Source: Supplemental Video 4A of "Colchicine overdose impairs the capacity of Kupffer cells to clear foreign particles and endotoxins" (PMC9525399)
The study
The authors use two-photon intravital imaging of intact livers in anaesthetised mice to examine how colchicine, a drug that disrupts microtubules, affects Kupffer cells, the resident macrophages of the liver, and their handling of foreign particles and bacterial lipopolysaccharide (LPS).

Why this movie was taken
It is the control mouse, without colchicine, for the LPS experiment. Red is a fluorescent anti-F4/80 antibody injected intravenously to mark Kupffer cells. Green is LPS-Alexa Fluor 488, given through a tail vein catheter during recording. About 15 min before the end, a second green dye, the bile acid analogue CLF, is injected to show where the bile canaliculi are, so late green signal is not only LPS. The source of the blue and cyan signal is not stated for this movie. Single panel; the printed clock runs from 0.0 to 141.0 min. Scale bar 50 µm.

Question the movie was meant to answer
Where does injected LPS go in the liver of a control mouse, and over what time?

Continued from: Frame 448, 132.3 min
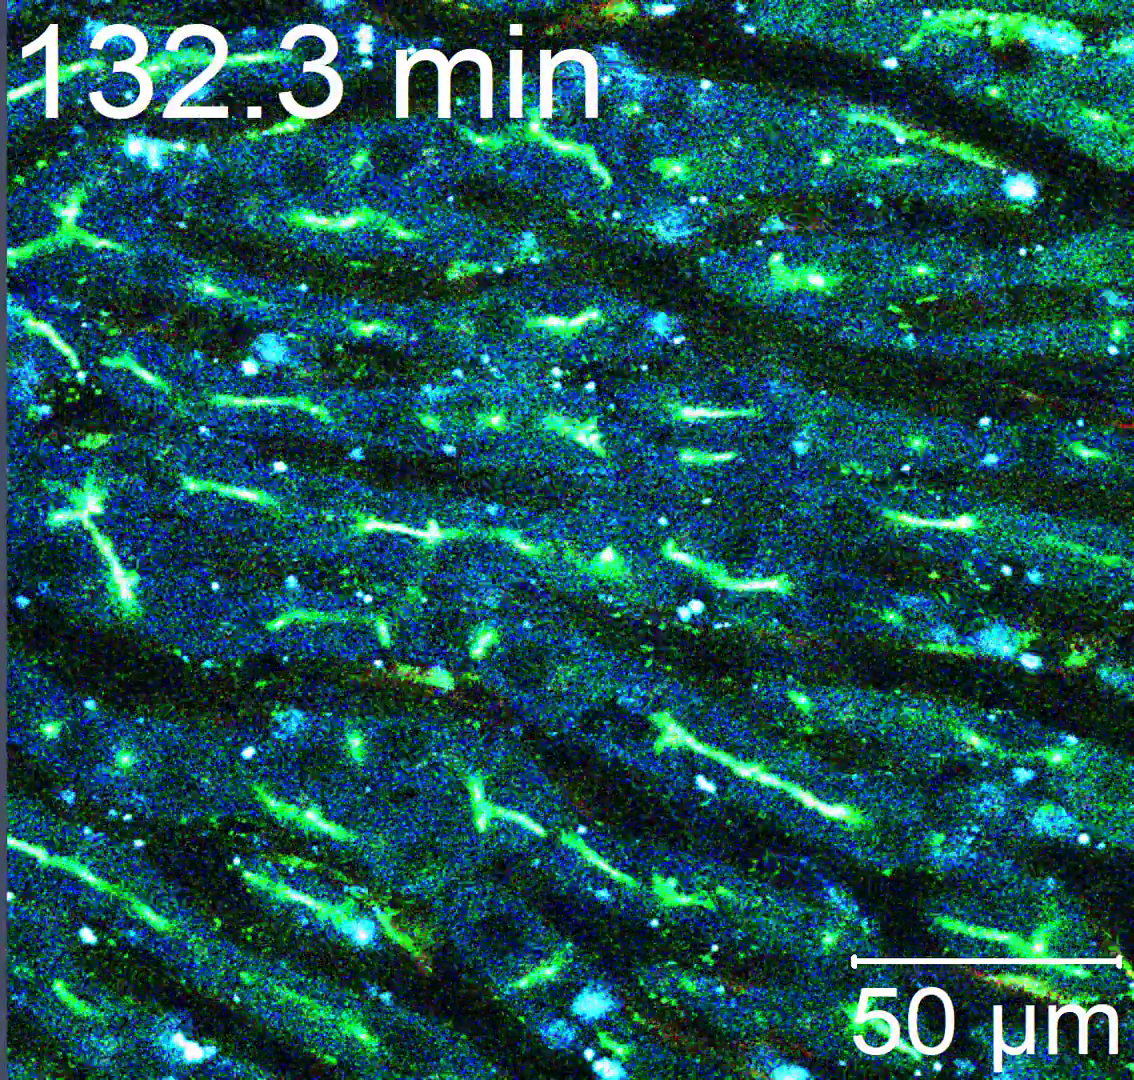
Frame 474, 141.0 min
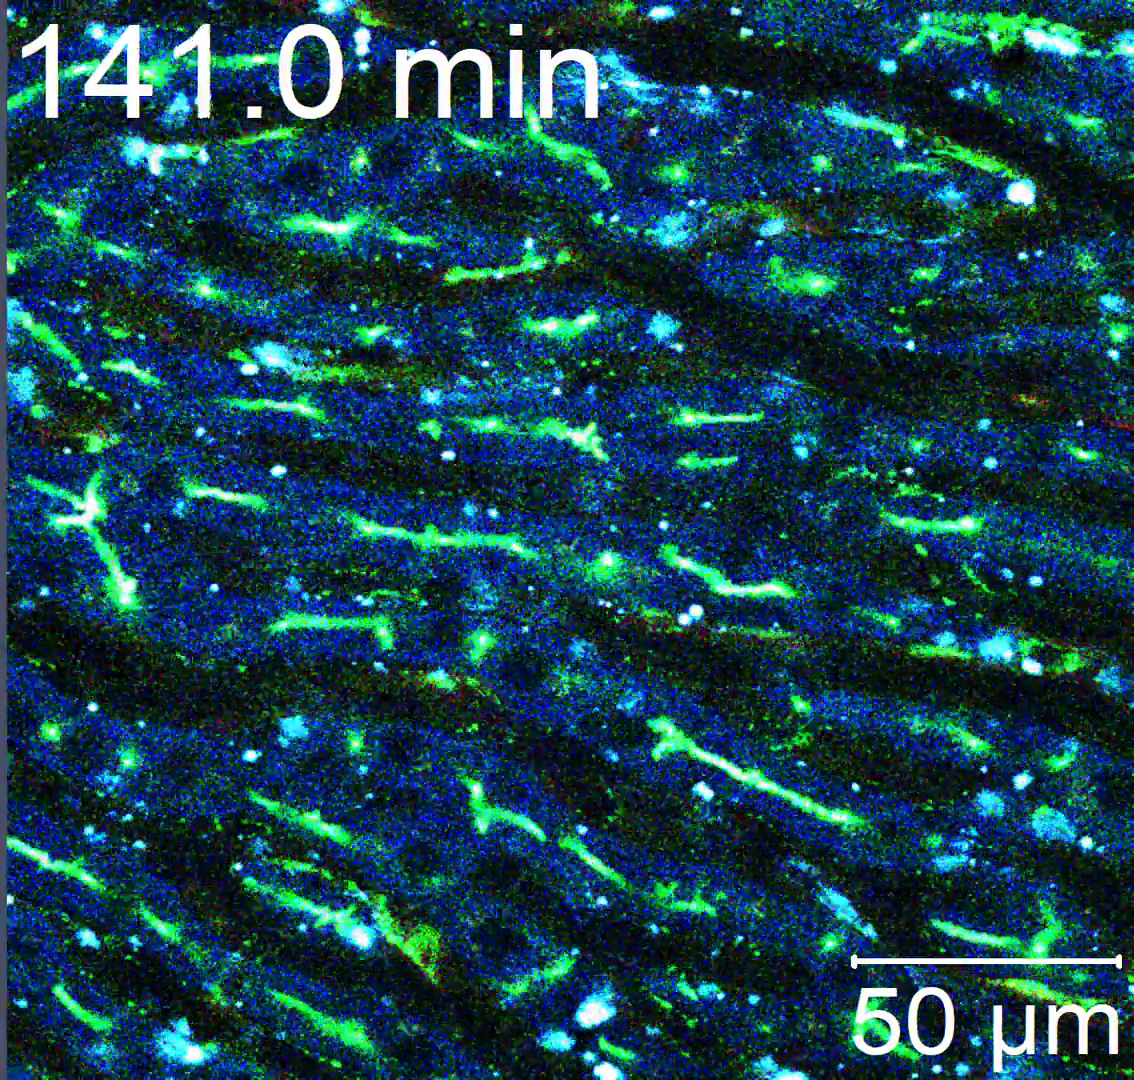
Hepatocytes have now exported most of their CLF, leaving bile as its main visible compartment. Cytoplasmic signal falls until about 136.6-138 min and then nearly levels off, including in the upper right cells that lagged, and darker nuclear areas stand out again. The canaliculi stay bright to 139.6 min. Some look thinner or broken by 141.0 min, but nearby deposits change too, so a focal shift explains this better than drainage.

With the cytoplasm cleared, beads and dashes with little F4/80 show more clearly along the right-hand sinusoids. They resemble the pre-CLF beads, supporting LPS retention in endothelium or thin Kupffer processes, though residual CLF cannot be excluded. A Kupffer cell at lower left shows a broader patch of F4/80 and LPS-channel signal from about 139.6 min, probably as more of it enters the section.

Overall, LPS was captured mainly by Kupffer cells within minutes and kept for about two hours. A second, slower store appeared from about 40 min as F4/80-poor beads along the sinusoid walls, and no transfer to bile was detectable before CLF.

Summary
The liver filters blood through sinusoids, where macrophages and endothelium can capture particles and hepatocytes can move solutes into bile. At baseline, F4/80-positive Kupffer cells line dark sinusoids. Labelled LPS enters the plasma from about 0.6 min and peaks there at about 4-6 min; roughly half of that gain is lost by 25 min, then the level holds. Kupffer cell label outpaces plasma by about 1.1-1.6 min, reaches half of its rise near 4 min and plateaus by about 15-20 min. Many remain LPS-positive to 126.6 min. Most changes in their outlines, and several abrupts losses of label, are better explained by changing optical sections than by movement or release. From about 43 min, LPS beads with little F4/80 multiply along the sinusoid walls, from about ten in the field to roughly 85-90 by about 102 min, then level off.

CLF fills the sinusoids at 126.8 min. Hepatocyte cytoplasm peaks at about 128.3 min, canaliculi appear from 127.3 min, and the cytoplasm has largely emptied by about 138 min. Sinusoid-to-bile transport was therefore working about two hours after LPS.

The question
Injected LPS goes mainly to Kupffer cells within minutes and is still there about two hours later. The frames from 1.6 to 13 min show capture, because label builds on F4/80-positive cells while plasma signal peaks and starts to fall; those from 16.3 to 126.6 min show retention. A smaller, slower share probably reaches sinusoidal endothelium, seen as F4/80-poor beads that increase between about 43 and 102 min. Hepatocyte cytoplasm shows no clear gain, and the places where CLF later marks canaliculi gain no LPS-channel signal between about 70 and 126 min; the canaliculi at 141.0 min follow CLF.

The movie answers the main destination and timing clearly, but the whole question only partly. It cannot separate surface-bound from internalised LPS, identify the bead-bearing cells, exclude slow, low-level hepatocyte uptake or biliary transfer, or tell intact LPS from freed dye.

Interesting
1. F4/80-poor LPS beads appear slowly, well after Kupffer cells have filled and plasma LPS has levelled, and then plateau. They could be endothelial endosomes gathering label from a dilute supply, label passed on from Kupffer cells, or thin Kupffer processes. Endothelial uptake is moderately likely, given the high endocytic capacity of these cells (PMC7396565). An endothelial reporter, and Kupffer cell depletion, would test it.

2. F4/80 fades relative to LPS: on labelled Kupffer cells it drops by roughly 40% between 30 and 126 min while LPS stays about level. The antibody may be internalised and degraded, F4/80 may be lost from the surface, or the dye may bleach. I am fairly sure of the shift but not its cause. Recording without LPS, varying light exposure, and re-injecting antibody would separate these; a pH-sensitive LPS label would show whether LPS enters acidic compartments.

3. Hepatocyte granules were present before LPS and do not brighten, yet their LPS-channel signal rises by about a sixth relative to their F4/80-channel signal, a shift not seen in the colchicine mouse. This could be a little LPS reaching hepatocyte lysosomes, or unequal fading; confidence is low. Matched recordings with unlabelled LPS, and a longer pre-CLF recording in one fixed plane, would test it.

4. Hepatocytes empty CLF unevenly: many on the left and centre lose half by about 131-132 min, but those on the right only by about 133-135 min. This could reflect zonation of transporters or later dye delivery; confidence is low because CLF arrival differs between vessels. Fitting uptake and export per cell, then staining for zonation markers and Mrp2, would test it.

